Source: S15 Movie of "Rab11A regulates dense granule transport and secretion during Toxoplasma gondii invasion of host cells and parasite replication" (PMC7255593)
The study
The authors express normal or inactive Rab11A, a regulator of vesicle traffic, in the parasite Toxoplasma gondii (RHΔKu80 strain) and test what it does in secretion, replication, motility and entry into host cells.

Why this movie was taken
It is part of the live imaging of Rab11A in parasites outside or entering host cells. An extracellular tachyzoite, filmed during invasion of a host cell (human foreskin fibroblasts are the hosts used in the paper), expresses normal Rab11A fused to mCherry; the drug Shield-1 stabilises the fusion protein so that it builds up. Left panel (labelled Rab11A): mCherry-Rab11A in grey. Right panel: transmitted light view of parasite and host cell with a green overlay, probably the same Rab11A signal in false colour, though the caption does not say. Spinning disk confocal, 2 frames per second; the printed clock runs from 00:00 to 00:27 (seconds). No scale bar is printed, and the parasite's front and rear are not labelled.

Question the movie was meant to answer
Where is Rab11A in the parasite during host cell invasion, and does its distribution change over time?

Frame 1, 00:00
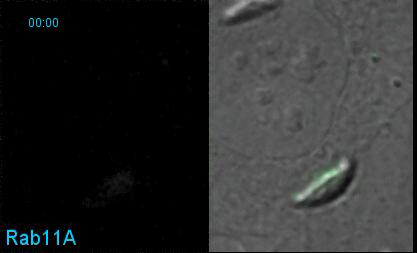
A Toxoplasma tachyzoite, a crescent-shaped cell about 7 µm long, is poised to enter a fibroblast. Tachyzoites are built for entry: the apical end carries the conoid and secretory organelles. From other work, micronemes release adhesins, rhoptries inject proteins that build a moving junction with the host membrane, and an actin-myosin motor under the plasma membrane pulls the parasite through that ring into a vacuole within tens of seconds. Rab11A, when bound to GTP, sits on vesicles and recruits motors and tethers that deliver cargo to the surface. The movie asks whether this traffic machinery becomes polarised as entry proceeds.

For now the parasite appears to be still outside or only attached: its outline is a smooth, full crescent, with no constriction that would mark a moving junction. It lies beside a large, smooth-edged oval with dense inclusions, probably the fibroblast nucleus and its nucleoli, so it is probably on the host cell body. mCherry-Rab11A is weak and spread through the parasite, somewhat stronger in one half, with no clear cap at either pole. That fits a mostly cytosolic or finely dispersed vesicle pool, though a parasite partly out of the confocal plane would also look dim. Which end is apical cannot yet be told.

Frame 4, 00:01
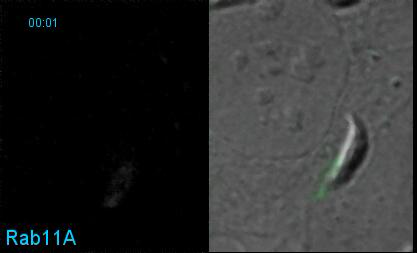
The tachyzoite is gliding over the host surface, not yet entering. It first pivots in place, swinging its long axis more upright beside the fibroblast nucleus, then slides lengthwise by more than half a body length in the last step between frames, its leading end narrower and more bent. The nucleus stays put, so the stage has not shifted. In other work, gliding is driven by myosin A pulling on actin coupled to microneme adhesins, and proceeds apical end first, so the end now leading past the nucleus is probably apical. Medium flow is less likely given the pivot and lengthwise slide, but other parasites nearby also move. No constriction marks a moving junction.

mCherry-Rab11A remains weak, with a slightly brighter spot toward the trailing end; one frame is too little to call polarisation. The signal lying behind the body is probably a lag between the two exposures during this fast slide, not shed material.

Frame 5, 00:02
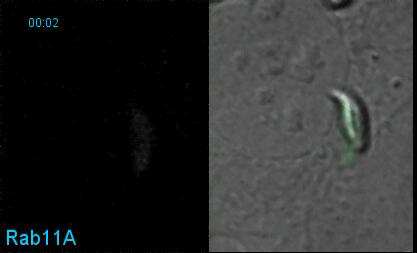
The tachyzoite is still gliding, now along a curved path. In this interval it advances about half a body length, its narrow leading end turning toward the concave side and passing over the edge of the fibroblast nucleus while the rear follows the same arc. Because the body follows its own curvature, this looks like the start of circular gliding, known from other work as a myosin A-driven movement of crescent-shaped tachyzoites; it strengthens the reading of the leading end as apical. Fine ridges appear in the host where the rear has just been, possibly its surface deforming under traction. With no constriction along the body, there is still no sign of entry.

mCherry-Rab11A now spans most of the parasite, with no stable cap at either pole. The signal overhanging the rear is shorter and has moved along with the cell, which supports exposure lag rather than a deposited trail. The apparent rear bias is therefore doubtful.

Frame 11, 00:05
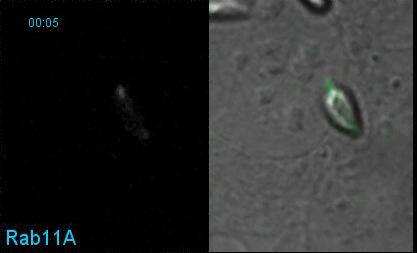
The tachyzoite has stopped gliding and is probably starting to enter the host. It first straightens and holds almost still, then creeps forward. The front edge of its refractile body stays nearly fixed while the rear advances, so the body shortens into a lemon shape, yet mCherry-Rab11A extends beyond that edge as a narrow tip. This fits an apical end squeezed through a moving junction and losing optical contrast inside the fibroblast. Tilting could shorten the outline, but should also shorten the Rab11A signal, which keeps most of its length. Exposure lag would leave signal behind the cell, not ahead of it.

Rab11A forms a small spot at the rear pole for about two seconds while the parasite is nearly still, so my doubt about any rear bias was too strong. That spot then fades and the entering tip becomes brightest. Vesicles may be gathering apically, but compression or a better focal position could also brighten the tip.

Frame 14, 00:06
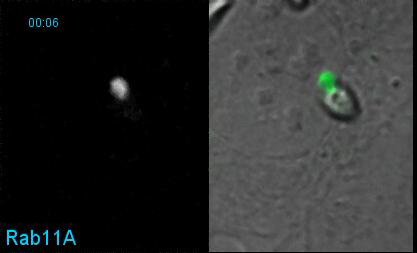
The tachyzoite is now passing through its entry site, and mCherry-Rab11A builds up sharply in the part already beyond it. The refractile body's front edge stays nearly fixed while its rear moves up, and the narrow tip ahead of it swells into a rounded lobe. The narrowing between lobe and body is probably the moving junction, with the apical end widening again inside the nascent vacuole.

Rab11A brightens at the tip in successive steps over about a second, while the portion still outside fades to a faint haze. This strengthens the case for apical polarisation, perhaps vesicles arriving to deliver membrane or secretory cargo. But the lobe gains far more signal than the rear visibly loses, so transport alone is an incomplete explanation; the front probably also came into the confocal plane as it sank into the fibroblast.

The Rab11A signal has now shortened overall, so tilting, which I argued against earlier, may contribute.

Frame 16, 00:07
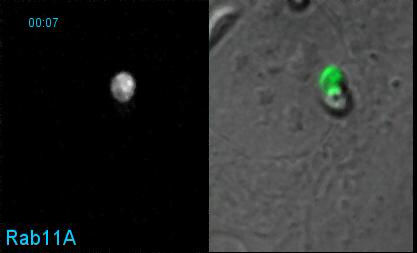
The tachyzoite keeps drawing itself into the fibroblast. The part past the entry site lengthens and widens while the refractile part outside loses about a quarter of its length, almost all from the rear. The outside part also swings into line with the lobe, probably as the motor pulls it through a fixed ring.

mCherry-Rab11A now fills the enlarged lobe instead of capping its tip, with a brighter patch along one flank and a dimmer zone opposite, possibly where the nucleus or another organelle excludes it. The part outside remains a faint haze. Because the bright zone grows with the entering portion, and total signal nearly doubles in this second, the front coming into the confocal plane probably explains much of the gain. The case for apical vesicle delivery is therefore weaker, though not excluded.

A step in the outline still separates lobe from refractile body, clearest on one flank, which supports reading it as the moving junction. Rab11A alone outlines only the smooth lobe, because the part outside is too dim to show the neck. No host membrane marker confirms it.

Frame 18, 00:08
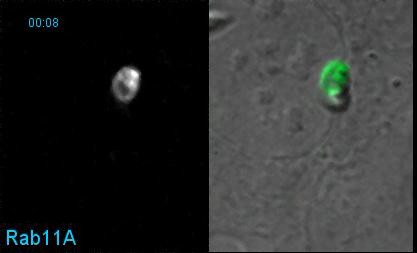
The tachyzoite keeps moving forward through its entry site, and the layout of its cytoplasm becomes readable. In transmitted light it has an hourglass outline: the labelled front meets the refractile rear at a shallow waist. The waist stays nearly still while the front advances through it and the rear closes up behind, as a parasite pulling through a fixed moving junction would look. A tilted parasite would shorten but not gain a waist, so entry is now well supported.

The dim zone sharpens into an oval hole ringed by mCherry-Rab11A, lying toward the rear of the entered part and to one side. Its size and smooth edge strengthen the reading that the nucleus excludes the protein, although a large vacuole could look similar. In other work the nucleus is squeezed as it passes the junction (PMC6893294), and its place just ahead of the waist would fit a nucleus that has recently come through.

Rab11A first brightens along the opposite flank, beside this hole; the brightest signal then lies farther forward, at one front shoulder, with a second patch behind it. Rab11A may mark Golgi or endosome-like compartments apical to the nucleus and vesicles moving forward from them. Rolling or a shift in the confocal section could also move the patch.

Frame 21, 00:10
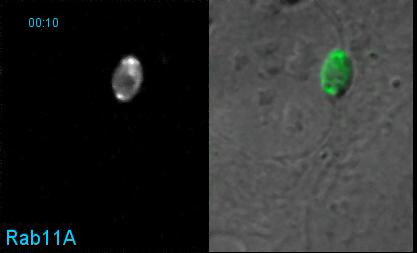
The tachyzoite finishes drawing its rear into the fibroblast, so far as these frames can show. Over about the first second its refractile rear shrinks to a small tapering rim and almost vanishes, while the front also advances. By the end, the Rab11A-labelled oval, about a tenth longer, covers nearly the whole visible body. From other work, the vacuole then seals behind the parasite, but no closure is resolved here. About five seconds from the first narrowing is quick: motor-competent tachyzoites averaged about 30 seconds in another host line, with a wide spread (PMC5101828). Settling flat into the confocal plane probably adds to the lengthening, but the waist that the rear has just passed through points to real entry.

mCherry-Rab11A first resolves into two bright patches along the front shoulder, then caps the tip with a streak running back beside the dim oval, which now lies nearer mid-body, as a nucleus should. This restores some support for apical vesicle delivery. In the last half second a spot also appears at the rear pole, recalling the one before entry; vesicles may gather there too, or the rear has just come into focus.

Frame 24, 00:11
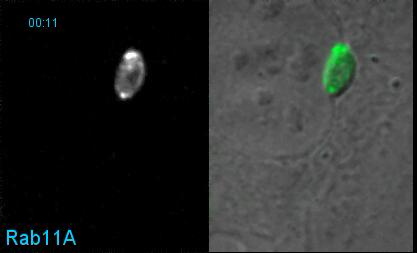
The tachyzoite, probably now inside the fibroblast, lengthens by about a tenth: its front pushes on while its rear hardly moves. It has no refractile part left outside, so this is probably the body relaxing back toward its crescent length after squeezing through the junction, or settling flatter in the confocal plane.

mCherry-Rab11A stays concentrated at both poles. Apically, the signal first spreads back toward the presumed nucleus, then condenses into a bright cap, with a smaller patch reappearing between cap and nucleus. This suggests vesicles gathering near the secretory apex, possibly from the Golgi or endosome-like region. The dim oval stays mid-body, so a simple focus change explains the cap less well than before.

The rear spot has lasted about 1.5 seconds, stretching inward, shrinking and returning to the pole, as a mobile vesicle cluster or compartment might. It is therefore more than a momentary focus effect.

The front now narrows, with a slight notch on one flank just behind the cap. A junction would already have passed along the whole body, so the notch is more probably the shape of the apical end or a bend in the cell.

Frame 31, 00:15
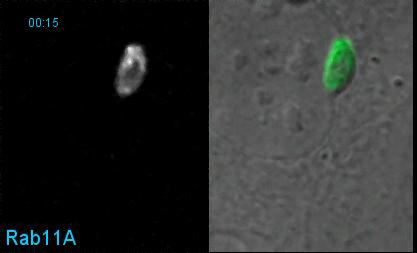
The tachyzoite has slowed almost to a stop, advancing by less than a tenth of its length over about four seconds while its Rab11A compartments reorganise. A parasite already inside would have no further need of the motor, so the slowing fits completed entry. The apical cap persists for most of this time, so it was a stable accumulation, and the patch between cap and presumed nucleus condenses into a compact spot. That spot probably belongs to the Golgi or endosome-like region, and Rab11A vesicles may move between it and the apex, though none is seen travelling.

In the last half second or so, the cap fades sharply, leaving the spot near the nucleus among the brightest points. The rear spot, which had spread and shifted slightly off the pole, dims too. The fibroblast's nucleoli keep the same sharpness and total Rab11A signal falls only about 5 percent, so a focal shift explains this poorly. Vesicles may have dispersed or fused, with Rab11A released to the cytosol, or the parasite may have rolled slightly.

The front stays narrow, with the notch behind the cap still mainly on one flank, as a fixed feature of the cell's shape would be.

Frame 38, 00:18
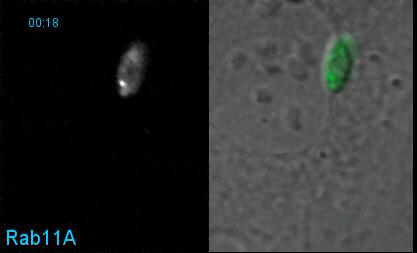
The tachyzoite has essentially stopped advancing, yet its Rab11A compartments keep changing, so this traffic does not depend on forward movement. mCherry-Rab11A first brightens into a compact spot near the rear pole for about a second. As that spot fades, the apical pool condenses into separate foci and then a bright cap. The spot between cap and presumed nucleus stays in place, as a Golgi or endosome-like compartment might. Host detail is steady while the rear spot comes and the foci form, so vesicles probably cluster and disperse at both poles; nothing is seen travelling between them. Nucleoli begin to change as the cap becomes brightest, so focus may add to its peak.

In the last half second, the cap disappears and a bright spot shows near the rear, slightly forward along one flank. The Rab11A signal at the tip falls by about three-quarters while the rear does not dim. Nucleoli and the nuclear edge change appearance together, so the focal plane has probably slid off the front of a tilted parasite; this is not a switch of polarity. Staying in place is what a parasite resting in its vacuole would do, and adds nothing against entry.

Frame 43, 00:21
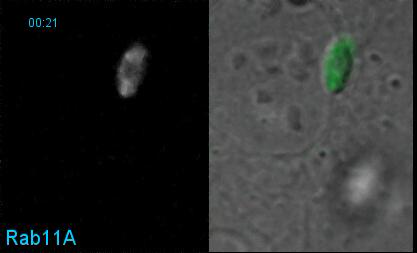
The tachyzoite stays in place for about 2.5 seconds while only part of its Rab11A can be followed. The fibroblast's nucleoli keep the altered look they took on at 00:18, so the shifted focal plane persists and still favours the parasite's rear half. Within this plane, a compact mCherry-Rab11A spot persists near the rear for about two seconds, making small shifts around one flank, then loses its sharp peak and leaves a broad rear patch. This could be a cluster of vesicles or a small endosome-like compartment that disperses or moves slightly out of the confocal plane. Its persistence makes it a real structure, although the focal shift may have first revealed it.

The front holds a broad, dim pool with a faint spot in it, and the presumed nucleus is still a dim oval between front and rear pools. The missing apical cap cannot be read as loss, because the tip is poorly sampled here. No transfer between the poles is visible.

The blurred body passing beside the parasite is probably another cell drifting above the focal plane. The studied parasite does not move with it, as expected of a cell anchored or held inside the host.

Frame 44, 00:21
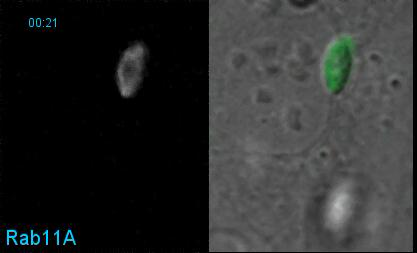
The tachyzoite stays anchored, and its Rab11A pattern changes little in this single half-second step. In the same shifted focal plane, mCherry-Rab11A forms a ring around the presumed nucleus; the front pool dims by about a tenth, and the rear keeps its overall signal while its patch softens to a small bright point at the pole. Changes this small are no larger than those between other neighbouring frames, so dispersal of vesicle clusters is possible but not shown, and no Rab11A is seen travelling between the poles. The pattern also says little about the apex, which lies largely outside this plane.

The unlabelled-looking body nearby now resolves into an elongated shape close to tachyzoite size, so it is probably another parasite above the focal plane, too far out of focus to show any Rab11A. It shifts by about half a parasite length, partly sideways to its long axis, which fits drift better than gliding. The studied parasite does not drift with it, consistent with being held firmly by the host.

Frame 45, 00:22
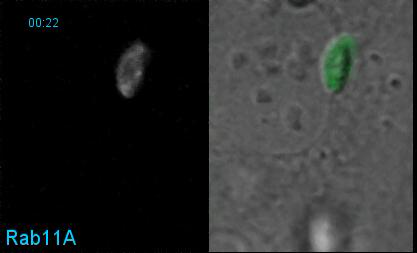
The tachyzoite stays anchored beside the fibroblast nucleus while its Rab11A pool shifts from a fairly smooth ring to a more mottled pattern. In this half-second or so, mCherry-Rab11A dims by about a fifth just ahead of the presumed nucleus, the small point at the rear pole broadens into a patch reaching forward along one flank, and a faint spot appears on the opposite flank, level with the nucleus. The nuclear hole is less cleanly outlined, perhaps because vesicles or small endosome-like compartments now lie over or beside it. These differences are close to frame-to-frame noise, and nucleoli show that the focal plane is still shifted away from the parasite's apex, so one step cannot show delivery or a new polarity.

The parasite's outline and position barely change, as expected of one that has come to rest in its vacuole. The out-of-focus neighbour keeps moving away and is leaving the field, probably still drifting, while the studied parasite holds firm.

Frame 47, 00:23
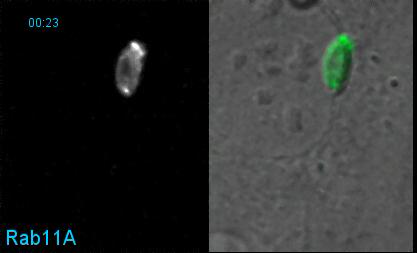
The tachyzoite again shows Rab11A concentrated at both poles, and the cap and spot are probably lasting compartments that the confocal plane has found again. Over the first half-second, mCherry-Rab11A stays mottled, with only a slightly stronger front patch and the flank spot beside the presumed nucleus. In the next step it becomes an intense apical cap running along one front shoulder and a compact rear spot, while the flank spot is lost in a brighter rim around a sharply dark nucleus.

The fibroblast's nucleoli soften and its nuclear edge changes from a light to a dark line, reversing the change seen at 00:18, so focus has shifted back, probably bringing the parasite's middle into the plane. Total Rab11A signal jumps by about two-fifths in the same step, most of it in the front half. Rapid vesicle recruitment could add to the brightening, but no vesicles are seen travelling to either pole. The weak apex of the last five seconds was therefore probably mostly a matter of the plane, not of Rab11A leaving.

The parasite neither advances nor changes shape, so this Rab11A arrangement belongs to a parasite at rest, probably already inside the host.

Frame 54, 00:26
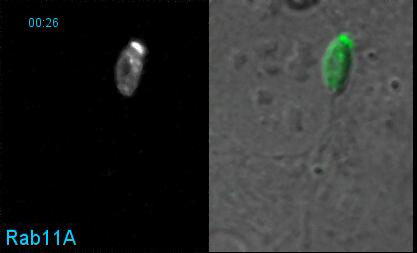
The tachyzoite holds a strong apical pool of Rab11A for the whole interval while its rear pool is lost, so the bipolar pattern gives way to an apical one. The mCherry-Rab11A cap tightens into a short, sharply edged bar across the tip. The rear spot lasts about a second, then disappears and does not return. The fibroblast's nucleoli stay equally sharp throughout and only one pole fades, so this is probably not a focal shift, although the parasite could roll and carry its rear spot out of the plane. Vesicles are probably being held near the secretory apex, perhaps docked for delivery, but neither fusion nor rear-to-front transport is visible.

In the last half second, small foci brighten beside the nucleus on its apical side, where the earlier Golgi or endosome-like spot lay. Steady nucleoli make it more likely that these foci brightened or moved into view within the parasite than that focus revealed them.

The parasite still does not advance, as expected once entry is over: apical enrichment is well supported in this resting parasite.

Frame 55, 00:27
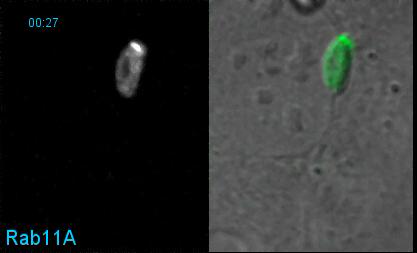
The tachyzoite keeps its apical Rab11A pool to the end of the movie without moving. mCherry-Rab11A still forms a tight bar across the tip, while the foci on the apical side of the presumed nucleus blend into a smoother signal and the nuclear hole becomes clearer and longer. The fibroblast's nucleoli do not change in this step, so those inner changes probably reflect movement of small compartments or a slight roll of the parasite, not focus. The bar lasts through them, which supports a persistent apical compartment, probably vesicles held near the secretory apex. The rear keeps only a diffuse signal.

A thin line runs from the rear pole along the course of the fibroblast's nuclear edge, so it is probably that edge and not a tether; it carries no visible Rab11A. The parasite therefore rests across the margin of the host nucleus, above or beside it.

Overall, Rab11A changes from weak and dispersed during gliding, through enrichment at both poles, to mainly apical. The waist seen at about 00:06-00:09 and the disappearance of the refractile rear make entry very probable, though no host membrane marker shows the vacuole closing.

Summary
A *Toxoplasma* tachyzoite glides and enters cells using an actin-myosin motor, while GTPases such as Rab11A direct vesicles to its surface. At 00:00–00:02 the parasite glides along a curve over the fibroblast, with Rab11A weak and dispersed. It then stops, and by 00:05 begins to narrow at its front. By 00:06 a strongly labelled front lobe extends beyond a shortened, refractile rear; until about 00:09 the two meet at a waist that stays nearly still once the parasite has swung into line, while the body moves through it. By 00:10 the refractile part has nearly vanished and Rab11A outlines almost the whole cell. These frames make entry between about 00:05 and 00:10 very probable. Five seconds is quick; motor-competent tachyzoites averaged about 30 seconds in another host line (PMC5101828). Tilting into the confocal plane probably contributes to the shortening and brightening but does not make a waist. No host membrane marker shows the junction or vacuole closure.

From 00:11 the parasite lengthens, slows, then stays put, as one already inside would. Rab11A surrounds a dim oval, probably the nucleus, and appears at both poles. From about 00:23 an apical pool, soon a tight bar, persists to the end; the rear spot is gone by about 00:24.

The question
The movie answers this partly. During probable entry, Rab11A is strongest in the leading, probably apical, part (00:06), then forms a cap and a rear spot with a perinuclear ring between them (00:11). The distribution does change in steady focus: the cap weakens at 00:15 and re-forms by about 00:17, and a tight apical bar dominates at 00:26–00:27. Apical enrichment is therefore clear but not constant, and a second pool appears at the rear.

The cause is less clear. The parasite starts largely outside the confocal plane, so the dim signal at 00:00 and the jump at 00:06 cannot be read as recruitment. The focal plane is shifted from about 00:18 to 00:23, as host nucleoli show, so the weak apex in that time is probably not a loss of Rab11A. One cell, without junction or apical markers, cannot tie these changes to stages of invasion.

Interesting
1. The apical Rab11A pool persists for four seconds after movement stops, in steady focus (00:23–00:27). It could be vesicles held for delivery after entry; in other work dense granule contents are released after invasion at the apical annuli (PMC10857790), a possible destination that this movie cannot identify. I am fairly confident of the pool, less of its function. Volumetric imaging with conoid, annuli and microneme markers, comparing normal with inactive Rab11A, would test this.

2. A rear Rab11A spot comes and goes (before 00:05, 00:10–00:20, 00:23). It might recycle membrane or supply the basal complex. Its presence is likely; its dynamics are uncertain because focus shifts once and the parasite may roll. Fast 3D imaging with a basal marker, plus photoactivated Rab11A to follow exchange between poles, would help.

3. The parasite comes to rest at the fibroblast's nuclear edge; the line at its rear follows that edge. The parasite may be stopped by the nucleus or lie above it by chance; this is speculative. Labelling host nuclear envelope and plasma membrane across many invasions would decide.

